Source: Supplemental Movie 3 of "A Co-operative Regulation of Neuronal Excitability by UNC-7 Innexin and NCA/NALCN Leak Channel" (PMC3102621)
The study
The authors combine genetics, behaviour, imaging and muscle electrophysiology in C. elegans to ask whether and how a gap junction protein (UNC-7) and a neuronal sodium/cation leak channel (NCA) interact in controlling neuronal activity and the neuromuscular system.

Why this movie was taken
It is one of a set of locomotion movies comparing wild type, single-pathway mutants, combined mutants and transgenic animals. This one shows an nca(lf) animal, nca-2(gk5);nca-1(gk9), which lacks both redundant pore-forming subunits of the NCA channel. It is a single-panel, low-magnification view of one worm; there is no fluorescent marker and the colours report nothing. Strains were cultured at 22°C. Age, frame interval, scale and whether the animal was touched are not stated. About 226 of the 337 frames are distinct, so some repeat.

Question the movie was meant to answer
How does an animal without NCA channel function move and hold its body over time?

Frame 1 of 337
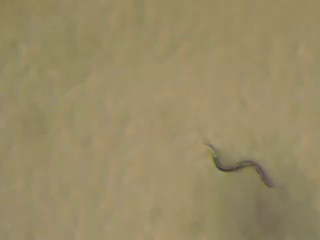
The system here is a motor circuit that keeps a worm crawling. Premotor interneurons excite cholinergic motor neurons, which contract body-wall muscle on one side while GABAergic motor neurons relax the opposite side. Alternating dorsal and ventral bends then travel along the body, and in this species stretch feedback between neighbouring motor neurons helps carry the wave. The NCA channel leaks sodium into neurons at rest, holding them depolarised enough to keep firing, while UNC-7 innexin electrically couples neurons, including the forward premotor interneurons to their motor neurons (PMC2694797). This animal lacks both NCA pore subunits, so the test is whether its circuit can start a bending wave and then sustain it. From other work, such mutants are "fainters": they start moving, then halt abruptly and straighten, especially the anterior body (PMC5638609).

At this moment the muscles hold a clear S, with two opposite bends at mid-body, so neuromuscular output can still produce alternating contraction without NCA. The narrow, pale end is probably the head, because the pale, narrow end leads in this study's crawling wild-type worm; the darker end is probably the tail. A still frame cannot settle that, nor show whether this posture is part of a travelling wave or a shape left over after the drive has stopped; the next frames should decide.

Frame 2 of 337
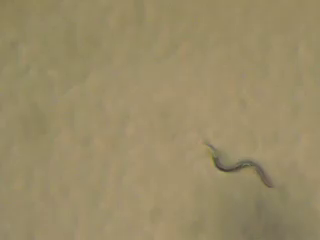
The worm holds the same S: both mid-body bends keep their place and depth, and neither end has advanced. Over one frame this cannot separate a halted animal from a crawling one, because a bending wave takes many video frames to travel a body length at ordinary video rates, and some frames in this movie are repeats. So the motor circuit's state is still open. If the posture persists, it would suggest that the motor neurons are not driving a new wave and that the bends are a held or leftover shape.

A blurred shadow beside the darker, probable tail end shifts while the worm stays put. It may come from a tool or hand above the plate, so any movement that follows could be a response to touch or vibration rather than spontaneous activity; no contact is visible yet.

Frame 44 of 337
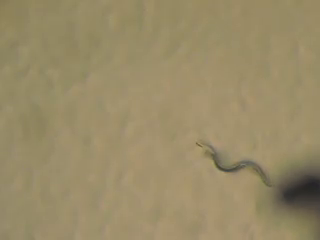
The motor circuit is producing a head movement rather than driving the whole body. After a still start, the narrow, pale end turns to one side and then reaches outward along its new direction, while the mid-body bends stay put and the opposite end draws in only slightly, if at all. Motor neurons and muscle at that end therefore still work without NCA, but drive to the rest of the body looks weak.

Earlier I treated a persistent S as a sign of halting; on agar, a gripping worm can slide through bends that stay fixed to the surface, so slow progress toward the narrow end remains possible.

A small swing of one end ahead of a still body is what an exploring head does, which supports the head assignment, although the start of a backward step is not excluded. The swing begins while the dark object, probably a pick, is still far away and strongly blurred, so touch probably did not trigger it and the head movement is probably spontaneous.

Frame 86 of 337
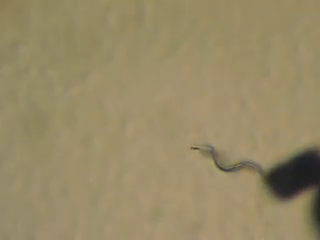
The motor circuit still moves only the head, and it does so before the worm has probably been touched. The head curls further to one side, then straightens and reaches outward, while the two mid-body bends keep their position and depth. The pick repeatedly passes over the tail, backs off and returns, but it stays much blurrier than the worm, so it is probably moving above the plate rather than pressing on the animal. A light touch hidden under the overlap cannot be excluded.

Whenever the tail is uncovered it has drawn in only slightly, by about a twentieth of a body length, consistent with at most a slow slide through fixed bends. The head motor neurons and neck muscles are therefore active while the body barely advances.

An experimenter would normally prod the tail to elicit forward crawling, which fits the head being at the far, exploring end. In wild type, posterior touch neurons excite forward premotor interneurons and produce prompt crawling. Because contact is doubtful, the lack of a crawl here says little about touch sensing or recruitment; what it shows is that this worm, left to itself, does not start a body wave.

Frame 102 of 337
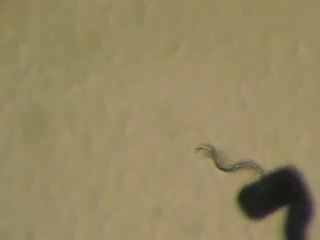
The motor circuit still confines its activity to the free, probable head end. That end gradually draws back a little and curls to one side, so its straight reach becomes a shallow hook, while the two mid-body bends keep their place and depth. Local muscle is contracting, but no bend passes into the body and the worm makes no forward progress.

The pick covers the tail throughout, and its edges sharpen as the interval goes on, so it is probably being lowered toward the agar. The head's withdrawal comes as it descends and could be a first reaction to light contact or vibration; it could equally be another head swing or a weak, aborted start of a reversal. Shortening by the curl itself could account for much of it. The fixed mid-body argues against the pick simply dragging the animal.

No escape wave starts, but because contact is at best just beginning, this is not yet evidence that the body motor neurons are hard to recruit without NCA.

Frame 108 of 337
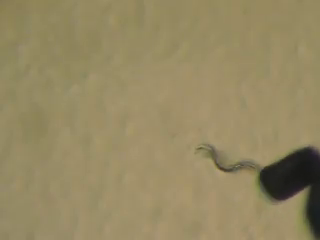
The worm's motor circuit produces no new movement here. The probable head keeps its shallow hook, both mid-body bends hold their place and depth, and the body neither slides nor shortens measurably. The head withdrawal seen earlier has therefore stopped, and it has not developed into a reversal, at least so far.

Meanwhile the pick shifts along the probable tail and its edges become sharp, so it is probably reaching the agar for a prod. Any contact remains hidden beneath it. If it is already touching, touch input is not yet recruiting enough motor neurons to launch a wave, as expected if neurons without the NCA leak rest too far from firing threshold. If contact is only just beginning, the stillness simply precedes the response. The interval is only a few frames and some may be repeats, so it cannot separate these. The held S shows posture persisting without propagation, but not whether muscles are actively maintaining it.

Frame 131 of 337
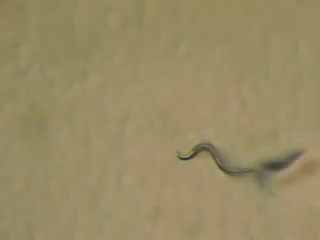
The prod recruits the forward motor circuit, and the worm begins to crawl. The pick, now in sharp focus, presses at the tail and leaves a mark in the agar when it lifts, so firm contact is well supported. The head reaches forward and curls, adding a new anterior bend. The next bend stays nearly fixed on the agar while body slides through it, and the rearmost bend flattens. This is bend propagation from head to tail, though the pick may have helped straighten the tail.

Advance continues as the pick withdraws, so pushing alone cannot explain it. Posterior touch neurons probably excite forward premotor interneurons strongly enough to bring motor neurons to threshold without NCA's leak. The response follows the pick's arrival in focus by only a few frames, so once contact is firm the circuit does not look slow to recruit.

The advance so far is only a fraction of a body length, so whether the drive lasts remains open. A poke at a head would also send a worm away from the pick, in reverse, but here the end that had been exploring leads, which favours forward crawling with the tail prodded.

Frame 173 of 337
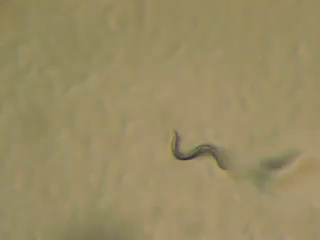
The motor circuit carries the evoked crawl a little further, then loses its drive. Early in the interval, with the pick clear of the tail, the worm slides forward through bends that stay fixed on the agar: the head extends, the newest anterior bend deepens, and the tail pulls out of the rearmost bend. The total advance is only about a quarter of a body length. Progress then slows almost to a stop, while the head still curls over and begins to swing back with little matching body movement.

This short burst, fading before a full wave cycle, fits the "fainter" pattern. Touch input probably brings forward-circuit neurons to threshold, but without NCA's depolarising leak they may not keep firing once that input declines. A normal pause is still possible, and the posture does not show classic anterior straightening, since the head region remains curved. The remaining head movement suggests that head motor output outlasts drive to the body.

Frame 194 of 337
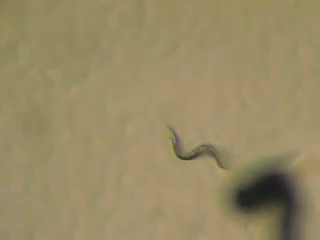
The body motor circuit has now stopped driving propulsion: the tail tip and both mid-body bends stay in place with unchanged depth, so the evoked crawl ended after its short burst. Only the anterior remains active. The head continues the swing it had already begun, slowly moving outward so that the anterior curve opens into a straighter reach. The tail does not follow, so the small advance of the head tip comes from this unbending rather than from crawling.

The last note said anterior straightening was absent; some now appears, closer to the described fainter posture, but an ordinary head swing would look similar. Probably forward-circuit neurons fall below firing threshold without NCA's leak once touch input fades, while head motor neurons retain some activity. The muscles could be holding the mid-body bends weakly, or friction with the agar could preserve them.

The out-of-focus pick passes above the worm and hovers near the tail without visible contact, and no new wave begins.

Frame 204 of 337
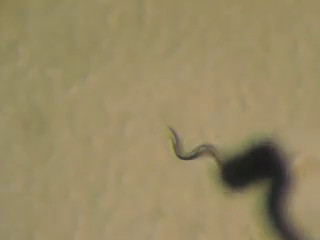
The body motor circuit stays inactive, and the head swing that outlasted the crawl has now stopped as well. The anterior keeps its opened, gently curved reach, both mid-body bends hold their place and depth, and any change at the head tip is too small to count as a withdrawal. The worm therefore does not restart crawling by itself here, which extends the pause and fits a fainter-like halt. The interval is too short to exclude an ordinary pause.

The pick meanwhile comes down to the tail and covers its tip by the end, its edges sharpening as it nears the agar. No wave or reversal has begun, but contact may be only starting or not yet made, so this is not evidence of failed touch sensing. The coming prod tests whether strong touch input can bring the forward circuit back to threshold. If it does, the halt probably reflects lost excitatory drive, as expected without NCA's leak, rather than muscle unable to contract.

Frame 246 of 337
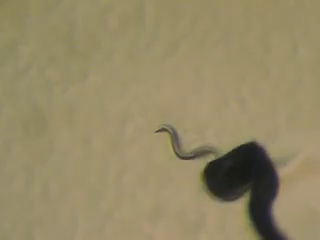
The second prod restarts the forward motor circuit, so the halt was not a loss of muscle contractility. The worm stays still while the pick is lowered over its tail, and only once the pick is sharply focused near the agar does the head tip begin to hook. The head then quickly pushes forward and turns, forming a new anterior bend. The next bend stays in place as body slides through it, so this is crawling as well as a head swing, and the bend nearest the tail flattens somewhat.

Posterior touch input probably brings forward premotor and motor neurons back to threshold despite the missing NCA leak. Recovery after the pause fits drive that can be initiated but is poorly sustained, though it cannot locate the weak neurons. The pick moves forward and hides the tail, so it may be pushing the rear; the new bend at the far end is harder to explain by pushing. Whether this burst outlasts contact is not yet known.

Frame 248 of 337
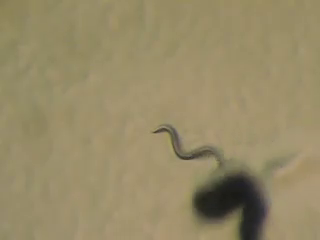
The forward motor circuit keeps driving the crawl as the prod ends. The pick lifts off, blurring as it rises and moving back from the worm, while the head tip advances by about 3% of a body length over two frames, the same pace as while the pick was down. The anterior and middle bends keep their place and shape, so body is probably sliding through bends fixed on the agar, although a head extension over so short an interval would look much the same.

As the pick clears, a curve appears running from the rear bend toward the still-hidden tail tip. It may be the tail itself or partly the furrow the tail is lying in, so it shows that the rear end had not been pushed straight but does not report muscle activity there.

With touch input probably ending, the test is now persistence: without NCA's leak, forward premotor and motor neurons would be expected to fall silent again soon. The drive has not weakened yet.

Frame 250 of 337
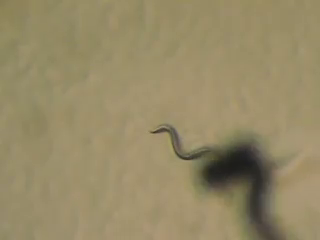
The forward motor circuit keeps driving a steady crawl just after the prod. The head tip goes forward by another 2% or so of a body length, close to its pace during the prod, while the anterior and middle bends stay fixed on the agar with unchanged depth. Repeated steps of similar size in one direction make sliding through fixed bends the likely reading, although a head extension still cannot be excluded because the tail is hidden.

The pick swings over the rear of the worm and blurs further, so it is probably passing above the body rather than pressing on it. If so, the movement is outlasting touch, and motor neurons lacking NCA can carry activity for at least a short time after the stimulus. The rear bend is now covered, so its disappearance is not evidence that the posterior muscles have relaxed. The interval is far too short to test whether this drive fades as the first burst did.

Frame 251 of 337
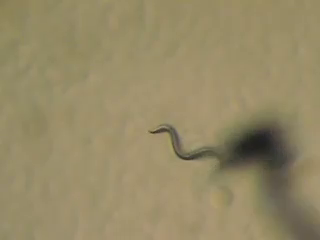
The forward circuit is still driving the head end onward with the pick lifting away. Over this single frame the head tip goes forward about 1% of a body length, in line with the preceding frames, while the anterior and middle bends keep their place and depth. The worm shows no reversal or new head bend. One step alone would prove little, but the run of equal steps is a continuing crawl rather than flicker, and it is now probably carried by neurons firing without touch input, which is where loss of the NCA leak should matter most.

As the pick rises and blurs further, the curve behind the rear bend reappears. It had only been covered in the last frame, so nothing suggests that the back of the body moved abruptly when the prod ended. The blur of the pick hides where the tail stops and any furrow in the agar begins, so whether posterior muscles are holding that curve cannot be read here.

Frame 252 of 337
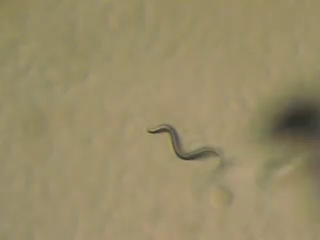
The whole worm is now free of the pick, so any movement from here must come from its own motor circuit rather than from being pushed. The tapered tail tip is exposed at the end of the rear bend, curving slightly to one side. The posterior muscles, or the agar's grip, therefore still hold a shallow bend at the end of the body. The pale curve running on behind the tip is in the agar, probably the furrow the tail has just left or a mark from the pick.

The head tip moves forward once more by about the same step and tilts slightly, while the anterior and middle bends stay fixed. The unbroken run of forward steps since the prod favours a continuing crawl at a steady pace; a head extension contributes at most part of it, though tail advance cannot be measured because the tail was covered a frame ago.

With the tail visible, it can now show whether forward motor neurons keep driving the body without NCA's leak, or whether only the head stays active, as after the first prod.

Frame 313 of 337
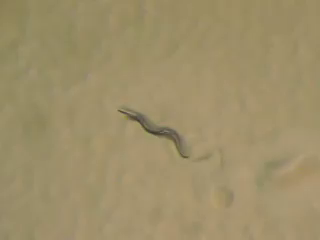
The forward motor circuit outlasts the prod, then runs down. With the pick gone, the head swings to the opposite side and adds a new anterior bend, while body slides through older bends that stay nearly fixed on the agar. The tail follows this path, leaving a fine groove where the rear bend lay, so whole-body crawling, not just head extension, continues after touch has ended.

The total advance is roughly a third of a body length, and more than half of it comes in the first dozen or so frames. Tail speed falls from about 1.5% of a body length per frame at first to about 0.5% through the middle of the interval and about 0.1% near its end. Meanwhile the head swings back and the anterior opens into a nearly straight reach over a shallow new bend.

This second fading burst resembles the first, which also began fast and decayed over a similar number of frames, and it strengthens the fainter reading. Without NCA's sodium leak, forward-circuit neurons probably fire after touch but cannot keep themselves depolarised. Slight tail creep continues, so a complete halt is not established, and an ordinary pause remains possible.

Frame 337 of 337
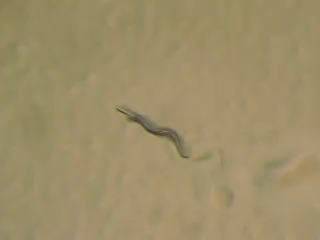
The body motor circuit has now stopped driving propulsion, completing the run-down of the second crawl. The tail tip stays at the near end of its groove and both body bends keep their place and depth, so the slow tail creep left open in the last note is no longer measurable. Only the head still moves. It swings slightly outward early on, lengthening the anterior's nearly straight reach, then settles with no new bend or reversal.

A straight anterior in front of a body that keeps its bends resembles the fainter posture described in other work. Two prods have each been followed by a short crawl that faded without visible restraint, so this worm's circuit and muscles can generate movement but do not sustain it here. Probably, without NCA's sodium leak, premotor or motor neurons fall below firing threshold as touch drive decays. The movie ends too soon to exclude an ordinary pause, and behaviour alone cannot identify the failing neurons.

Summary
Premotor interneurons and motor neurons drive alternating bends that carry a worm forward, and NCA's sodium leak normally helps keep such neurons active. In this NCA-lacking worm, the body held an S with little or no advance through frame 108, while the probable head swung and curled (frames 24–102). The pick passed over the tail from about frame 58, but was probably still above the plate until about 97–108. Once it reached the agar, a head-to-tail wave followed (by frame 131). This crawl ran for about another quarter of a body length (131–173), slowing, and had stopped by 194, although the head still swung; by 204 that too had ceased. A second prod restarted crawling (from about 237), and the worm kept the same pace as the pick lifted (246–252). It then advanced about a third of a body length on its own, slowing to a near stop by 313 and showing no measurable propulsion by 337. Touch probably brings the forward circuit to threshold, but without NCA that firing probably fades. Real durations are unknown because the frame interval is not given.

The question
The movie answers it partly. This worm moves in short forward bursts after prodding and is otherwise nearly stationary. It makes a coordinated wave (frames 108–131, 237–252 and 252–313), so muscle and forward circuit can work, but each crawl fades without visible restraint (131–194 and 252–337). In both, the tail starts at about 1.5% of a body length per frame, drops to about 0.5%, then stops. The study's wild-type worm instead crawls about one body length over its whole clip, about 0.5% per frame, without a prod or a stop. If frame intervals match, the mutant's evoked burst is no slower than wild type's unprovoked crawl; what it lacks is persistence. At rest it keeps its mid-body bends, while the anterior opens into a gentle curve (194–204) or nearly straight reach (337). This fits a fainter (PMC5638609). However, there is one mutant, one unprodded wild type and no time scale, contact is hidden and the final pause is short. The failing neurons also remain unresolved: other work places NCA in premotor interneurons (PMC5638609), yet nca(lf) animals also show weaker motor-neuron-driven muscle currents in a backward circuit from which premotor interneurons had been ablated (PMC8966088).

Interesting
1. The head keeps swinging after body propulsion stops (frames 173–194, and briefly after 313), and swings before any likely touch (24–80). Head motor neurons may depend less on NCA, or may receive other excitatory input; other work finds that separate parts of the forward circuit can generate rhythms independently (PMC5780042). The observation is fairly secure, the explanation is not. Calcium imaging of head and body motor neurons, with NCA restored in each group, would test it.

2. The mid-body keeps its bends after each crawl while the anterior opens (194–204, 337). Posterior muscles may stay active, or agar friction may preserve the shape. I am confident of the posture, unsure of the cause. Muscle calcium imaging, or silencing motor neurons on agar and in a low-friction medium, would separate these.

3. Both crawls start only when the pick comes into sharp focus at the tail (about 108–116 and 237), and both decay over a similar number of frames. Initiation by touch may be nearly intact while maintenance fails, with the decay set by how long neurons stay depolarised without the leak. Confidence is moderate for the pattern, low for the cause. Calibrated force steps in mutant and wild type, with premotor and motor neuron imaging, would tell whether a stronger touch lengthens the burst.

